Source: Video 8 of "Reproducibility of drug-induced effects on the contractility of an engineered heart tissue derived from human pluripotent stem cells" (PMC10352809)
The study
The authors make engineered heart tissues (EHTs), three-dimensional strips of cardiomyocytes in a fibrin-based matrix held between flexible microposts. The cardiomyocytes are differentiated from human pluripotent stem cells. They measure contraction by video and test quality criteria, two cell lines, electrical pacing and heart-acting drugs.

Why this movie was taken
It shows an EHT made from cardiomyocytes differentiated in-house from the human WTC-11 stem cell line, which carries the calcium indicator GCaMP6f (green, brighter when intracellular calcium rises). In the study, calcium videos of such tissues were acquired on an inverted fluorescence microscope. Single panel, green channel only, with no printed clock or scale bar. Frame interval, scale, tissue age, pacing and any drug are not stated for this clip. The file has 600 frames.

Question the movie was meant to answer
Is the calcium indicator visible in the tissue, and how, if at all, do its brightness and the tissue's position vary over time and across the field?

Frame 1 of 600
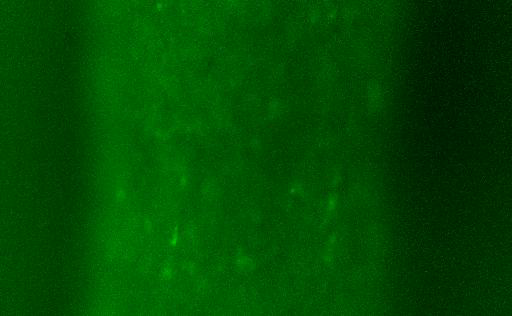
The tissue is a strip of human cardiomyocytes, differentiated from WTC-11 stem cells and held in fibrin between flexible posts, of which we see a middle stretch with both long margins. In such cells, an action potential opens L-type calcium channels, and the entering calcium triggers further release from the sarcoplasmic reticulum through ryanodine receptors. Calcium then binds troponin C and lets myosin pull on actin; SERCA and the sodium-calcium exchanger clear it, and the cell relaxes. Gap junctions normally spread excitation, so a well-coupled strip should brighten almost together and then shorten against its posts. GCaMP6f, which brightens on binding calcium, lets the movie test for that rhythm, while displacement of the cells reports contraction.

Here the reporter is visible across the whole strip as a diffuse glow, clearly above the surroundings, so indicator-bearing cells fill its width. Much of the haze is probably out-of-focus light from deeper layers. A few brighter spots, some drawn out along the strip's long axis, are probably single cells or clusters with more indicator or higher calcium, perhaps stressed or dying ones. A single frame cannot say whether this is diastolic calcium or part of a transient; that needs the following frames.

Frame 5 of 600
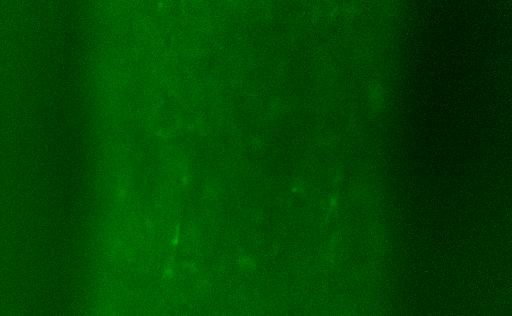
The strip's cardiomyocytes are probably clearing cytosolic calcium, late in a transient that began before the movie. The GCaMP6f glow falls slightly but steadily across the whole strip, with no front crossing the field, which suggests that the cells are declining together, as expected if gap junctions had excited them nearly in unison. SERCA would be returning calcium to the sarcoplasmic reticulum while the sodium-calcium exchanger exports the rest. Not all of the dimming is calcium, however: the cell-free surroundings fade over the same frames by nearly half as much as the strip, so fading background light or a settling lamp contributes too. If the remainder is calcium decay, the first frame was above the diastolic level.

The brighter cells also drift together, by about half a percent of the strip's width, almost purely sideways. Their spacing along the strip barely changes, so shortening is already over and the drift is probably the last elastic settling of the tissue after a beat. Several of these cells fade more than the haze around them, and one elongated cell looks thinner, probably partly because tissue movement changes their focus. A later rebound would show that calcium is cycling.

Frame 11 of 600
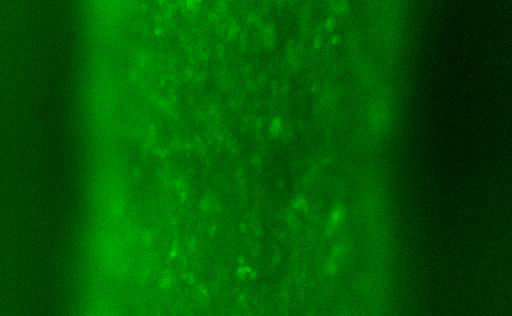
The cardiomyocytes first rest in diastole, then fire a synchronous calcium transient and contract. GCaMP6f settles at a low, nearly flat level with the cells almost still through frame 9. At frame 10 the whole strip brightens abruptly, reaching about two thirds of its rise, and it climbs further by frame 11. This rebound shows that calcium is cycling. No front is resolved, so excitation crossed this stretch within about one frame step, probably through gap junctions, with ryanodine-receptor release driving the steep rise.

Many previously indistinct cells now stand out, brightening unequally, perhaps through differing indicator content or calcium release, or because movement changes focus. At frame 10 all the cells have been carried the same way along the strip. Those nearest the less mobile end have already finished their travel, while the rest are about two thirds of the way. Most of this first movement is therefore common sliding, probably a pull from tissue outside the field, and the local spacing has closed by only about a third. By frame 11 it has closed by about two thirds. The stretch's own shortening therefore trails its calcium by a little under one frame, as expected while calcium loads troponin C and cross-bridges form. Whether the beat is paced or spontaneous remains unknown.

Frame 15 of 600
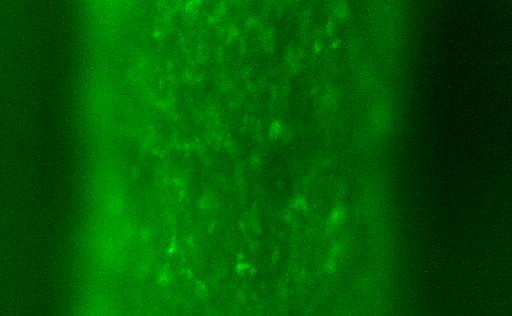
The cardiomyocytes keep shortening while their calcium transient passes its peak. The GCaMP6f glow is highest around frames 12 to 13, then falls modestly across the strip by frame 15, probably as SERCA and the sodium-calcium exchanger begin to outpace release.

Over the same frames, cells near the two ends of the field move toward each other along the strip, by about three percent of the distance between them. Most of this occurs by frame 13, and it then levels off. This convergence shows local shortening rather than sliding. By frame 15 the cells nearer one end are easing back while those at the other still creep inward, so the whole stretch is also drifting slightly.

Shortening reaches its limit only one or two frames after the reporter does. Myosin cross-bridges probably keep pulling while calcium remains on troponin C, although GCaMP6f's own kinetics, known to be slow for fast transients (PMC5138832), blur the exact delay. Not all cells follow the average: the bright elongated cell keeps brightening to frame 15 while the haze around it falls, perhaps because it handles calcium more slowly, carries more indicator that buffers calcium, or moves into focus.

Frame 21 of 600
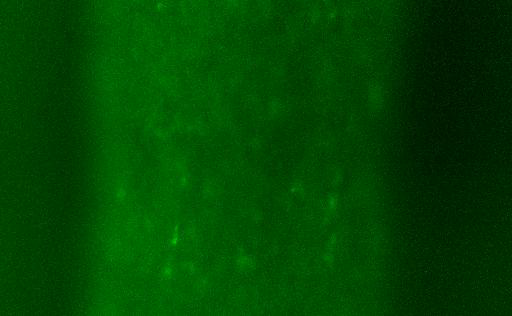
The cardiomyocytes relax as their calcium transient decays, completing the first full beat in the movie. GCaMP6f dims across the whole strip, fastest around frames 16 to 18 and more slowly through frame 21, with no resolved front. SERCA is probably refilling the sarcoplasmic reticulum while the sodium-calcium exchanger exports the rest.

Cells at the two ends of the field separate along the strip by roughly a tenth of their distance. Meanwhile, cells near opposite margins move slightly closer together. This lengthening with narrowing is what nearly incompressible tissue should do as cross-bridges detach and the bent posts spring back.

Most lengthening occurs between frames 16 and 18, and the cells are nearly still by 19 to 20, while the reporter keeps fading. Calcium has perhaps fallen below the level that sustains force, with GCaMP6f's slow calcium release prolonging the tail. The fine bright texture largely vanishes, but a few cells stay conspicuous, consistent with higher indicator content or resting calcium.

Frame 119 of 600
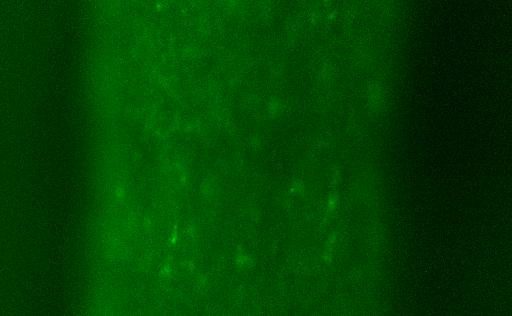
The cardiomyocytes run a steady calcium-contraction cycle, about 20 frames per beat, with no beat failing. GCaMP6f decays through frames 99 to 104, stays lowest near 107, begins to rise by 109, is high at 111 to 114, and falls again by 117 to 119. The five intervals since frame 10 all lie near 20 frames, from either pacing or regular spontaneous firing.

On these beats, cells near the less mobile end move before their own calcium has risen far. At 109 they have covered half their path while the reporter is only about a fifth of the way up. In the beats near 30 to 90 they also overshoot and recoil. The spacing within the stretch still closes just under one frame after the local calcium rise. Tissue beyond that end is therefore probably contracting first and dragging this stretch along, a hint that excitation arrives from there. By the beat at 109 the overshoot is already smaller.

The cells return to their earlier resting places each time, so posts and matrix restore tissue length without visible creep. Diastolic brightness drops clearly below its early level, but the cell-free surroundings dim by the same amount. Background light is therefore fading, and the indicator's own resting signal has hardly bleached.

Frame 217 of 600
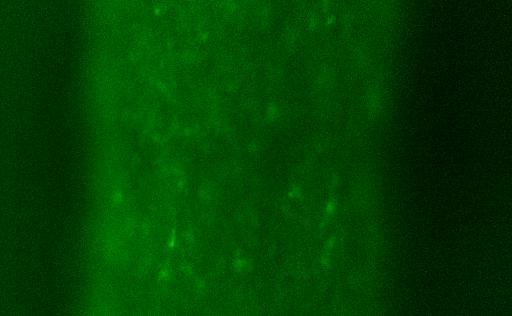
The cardiomyocytes keep firing without a missed beat, but the way contraction spreads through this stretch changes. GCaMP6f is near its floor at frames 205 to 207, is well up across the whole strip by 209, is high at 212, and falls through 215 to 217. The spacing is still just under 20 frames per beat.

Across the beats near 130 and 150, the early tug on the less mobile end fades and the overshoot disappears. From 150 onward these cells move with or after their own calcium rise, not before it. The sideways loop of the tissue also reverses: cells near one margin now swing outward during shortening and inward during relaxation. In patches that follow the tissue, calcium had risen almost together on both sides; now the margin opposite the round marginal cell leads by about a third of a frame. Excitation has probably begun entering from another place, as when a dominant pacemaker site moves, which is known in cardiomyocyte cultures (PMC9135279). Changed pull from tissue outside the field could also contribute. Resting positions are unchanged, so nothing has slipped.

As calcium rises, cells near the opposite margins still move apart, so the strip probably thickens as sarcomeres shorten it. The round marginal cell nearly merges with the haze in diastole and brightens with each beat, so it is probably a coupled, beating cell rather than a dying one.

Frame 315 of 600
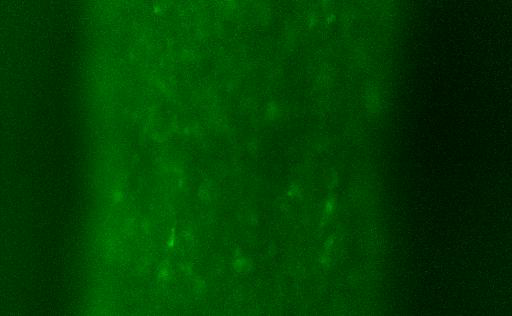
The cardiomyocytes keep the same calcium cycle and the newer contraction pattern, while the beat quickens slightly. GCaMP6f decays through 295 to 300, reaches a low, nearly flat diastolic level by 303 to 305, jumps across the strip by 307, is higher still at 310 and falls through 313 to 315. Five beats took about 100 frames early on and about 98 here, so the rhythm is regular but not perfectly fixed. Background and resting brightness are now stable. Cells again converge along the strip by 310 and are largely back by 315, so the posts still restore its length.

Not every cell follows the tissue average: the elongated cell and the round marginal one gain little over their surroundings by 307, when the haze is already bright, and stand out most around 313 to 315. They may handle calcium more slowly, but contraction probably also carries them through focus.

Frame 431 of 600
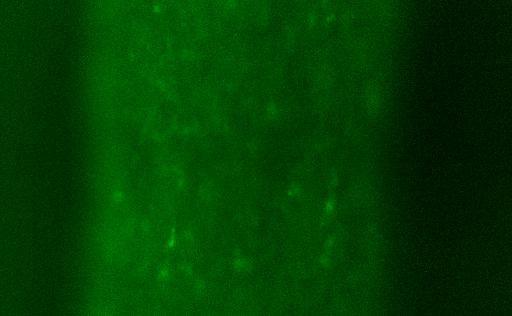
The cardiomyocytes still beat together after about six more cycles, with no sign of arrhythmia or uncoupling. GCaMP6f fades through frames 411 to 416, stays low until 421, jumps across the strip by 423, peaks near 425 to 426 and decays by 431. The beat now takes about 19.3 frames, against 19.5 over the previous five beats, so it has quickened a little further, which weakens the case for strict fixed-rate pacing.

At 423 calcium is about four fifths of the way up, but the spacing has closed by only about two thirds, and cells keep converging until 426, supporting the lag between calcium and force. The tissue then re-extends as before. The slightly dimmer glow at 431 than at 315 fits a slightly later point in the decay.

The late-standing-out cells repeat their behaviour, but not for the same reason, perhaps. The round marginal cell is broad and blurred at 426, then compact at 429 to 431, which favours contraction moving it through focus. The elongated cell keeps its outline and stands out most near 428, several frames after the upstroke, much more than it did when crossing similar positions along the strip on the way in. This fits slower calcium handling or heavier indicator buffering, although out-of-plane movement is not excluded.

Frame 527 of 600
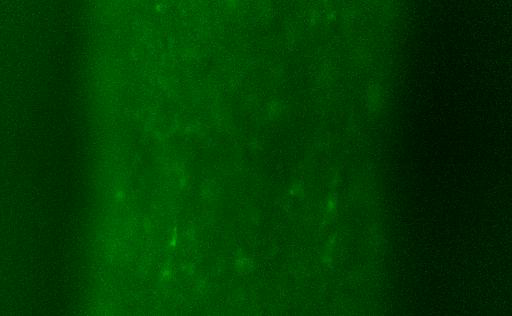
The cardiomyocytes are still cycling calcium and contracting as one unit after about five more beats, with no arrhythmia or uncoupling. GCaMP6f settles to its floor by 512 to 515, climbs across the whole strip by 517, is strongest around 519 to 521, and falls steeply by 525. The last five beats averaged 19.0 frames, against almost 20 at the start. The quickening is therefore sustained, which makes spontaneous pacemaking more plausible than fixed-rate pacing.

At 517 calcium is more than half up, but the round marginal cell has covered only about two fifths of its path along the strip; it is almost fully displaced by 519 and stays there through 522, so force again trails calcium.

Frames 431 and 507 nearly match in brightness, and resting positions are unchanged, so bleaching and creep are slight; 527 is dimmer mainly because it falls later in relaxation. The stretch now shortens by about 9 percent per beat, against about 10 percent in the first beats. This is a small loss of shortening at a faster rate, perhaps from changed loading or slightly smaller calcium release rather than clear fatigue.

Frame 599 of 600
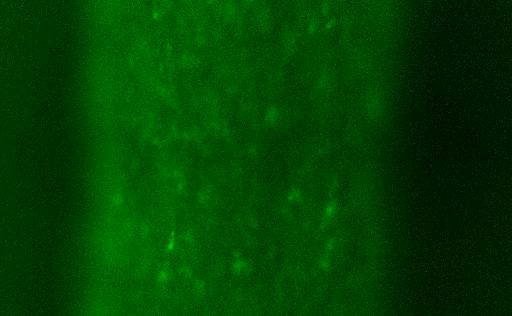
The cardiomyocytes finish the movie still beating as one unit, with their rhythm slightly faster. After about four more cycles, GCaMP6f falls from 579, reaches its floor by 587 to 590, rises across the strip at 591, is strong at 594 to 597 and is decaying at 599. The last beat took about 18.3 frames, against nearly 20 early on, and frames 581 and 599 match closely at that spacing. This further weakens fixed-rate pacing and favours a spontaneous rhythm that drifts, perhaps with warming or pacemaker-like currents in these immature cells.

At 591 the strip shows a clear separation of calcium from force: the reporter is about two fifths of the way up, yet cells have covered only about a tenth of their path along the strip, though they have begun to swing sideways. By 594 they have converged along it, moving much farther at one end, presumably as calcium-bound troponin let cross-bridges form. The calcium transient above background remains more than nine tenths as large as at the start, and the cells return to the same resting places, indicating sustained calcium cycling with little bleaching or creep.

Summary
In this strip, an action potential raises calcium in every coupled cardiomyocyte. In such cells, calcium on troponin C then lets myosin shorten the tissue, and SERCA and the sodium-calcium exchanger clear the calcium so it can relax. The movie opens late in a transient. The first upstroke comes at frame 10, GCaMP6f peaks near 12–13, shortening continues to about 14, and re-extension is nearly done by 19–20. Cells along the strip converge by about a tenth (slightly less late on) and the strip widens slightly; flexible posts probably help restore its length. There are 31 upstrokes with no missed or extra beat. The interval shortens gradually, from about 20 frames in the first beats to about 18.7 in the last. Local shortening trails local calcium by roughly 0.5–0.9 frame on every beat. Between about frames 110 and 150 the spread of contraction changes, without interrupting the rhythm. Resting brightness falls over roughly the first 150–200 frames, but the cell-free surroundings dim equally, so this is mainly fading background; the calcium transient itself loses less than a tenth.

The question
The movie answers it clearly for presence and rhythm, and partly for spatial spread. GCaMP6f is visible across the whole strip even at rest (frame 9), and brightens throughout it on every beat (frames 10–15, 109–114, 307–310, 591–597). The tissue moves on the same cycle, chiefly along its axis, and much farther at one end (compare 9 with 12). Brightness varies between cells, but focus, tissue depth and indicator content prevent reading this as calcium concentration. No front is seen from frame to frame. Averaged over beats, the two sides rise almost together early on, while later one margin leads by about a third of a frame. Without a time scale or distance scale, beats per minute and conduction speed cannot be given, and pacing cannot be settled.

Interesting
First, contraction switches pattern between about frames 110 and 150. In the first beats, cells near the less mobile end move up to about one frame before their own calcium half-rise, and in most of these beats they overshoot. Later they follow calcium by about half a frame, and the sideways loop reverses while resting positions stay fixed. I am confident of the change. My guess is that excitation began arriving from a different site, as pacemaker regions can move in cardiomyocyte cultures (PMC9135279); altered pull from outside the field is the alternative. The small calcium lead at one margin fits, although sideways motion may add to it. Voltage mapping of the whole tissue with both posts in view would test it.

Second, the beat interval shortens by roughly 6%. This could mean spontaneous pacemaking that drifts with warming or illumination. I am fairly sure of the trend in frames, less of its cause, since uneven acquisition could contribute. Timestamped recording with controlled temperature, light and pacing would test it.

Third, some cells brighten late. For the round marginal cell, which sharpens as it relaxes, focus change is my leading explanation. For the elongated cell, slower calcium clearance or indicator buffering fits better; confidence is low to moderate. A ratiometric indicator, or imaging with contraction blocked by blebbistatin, would separate them.

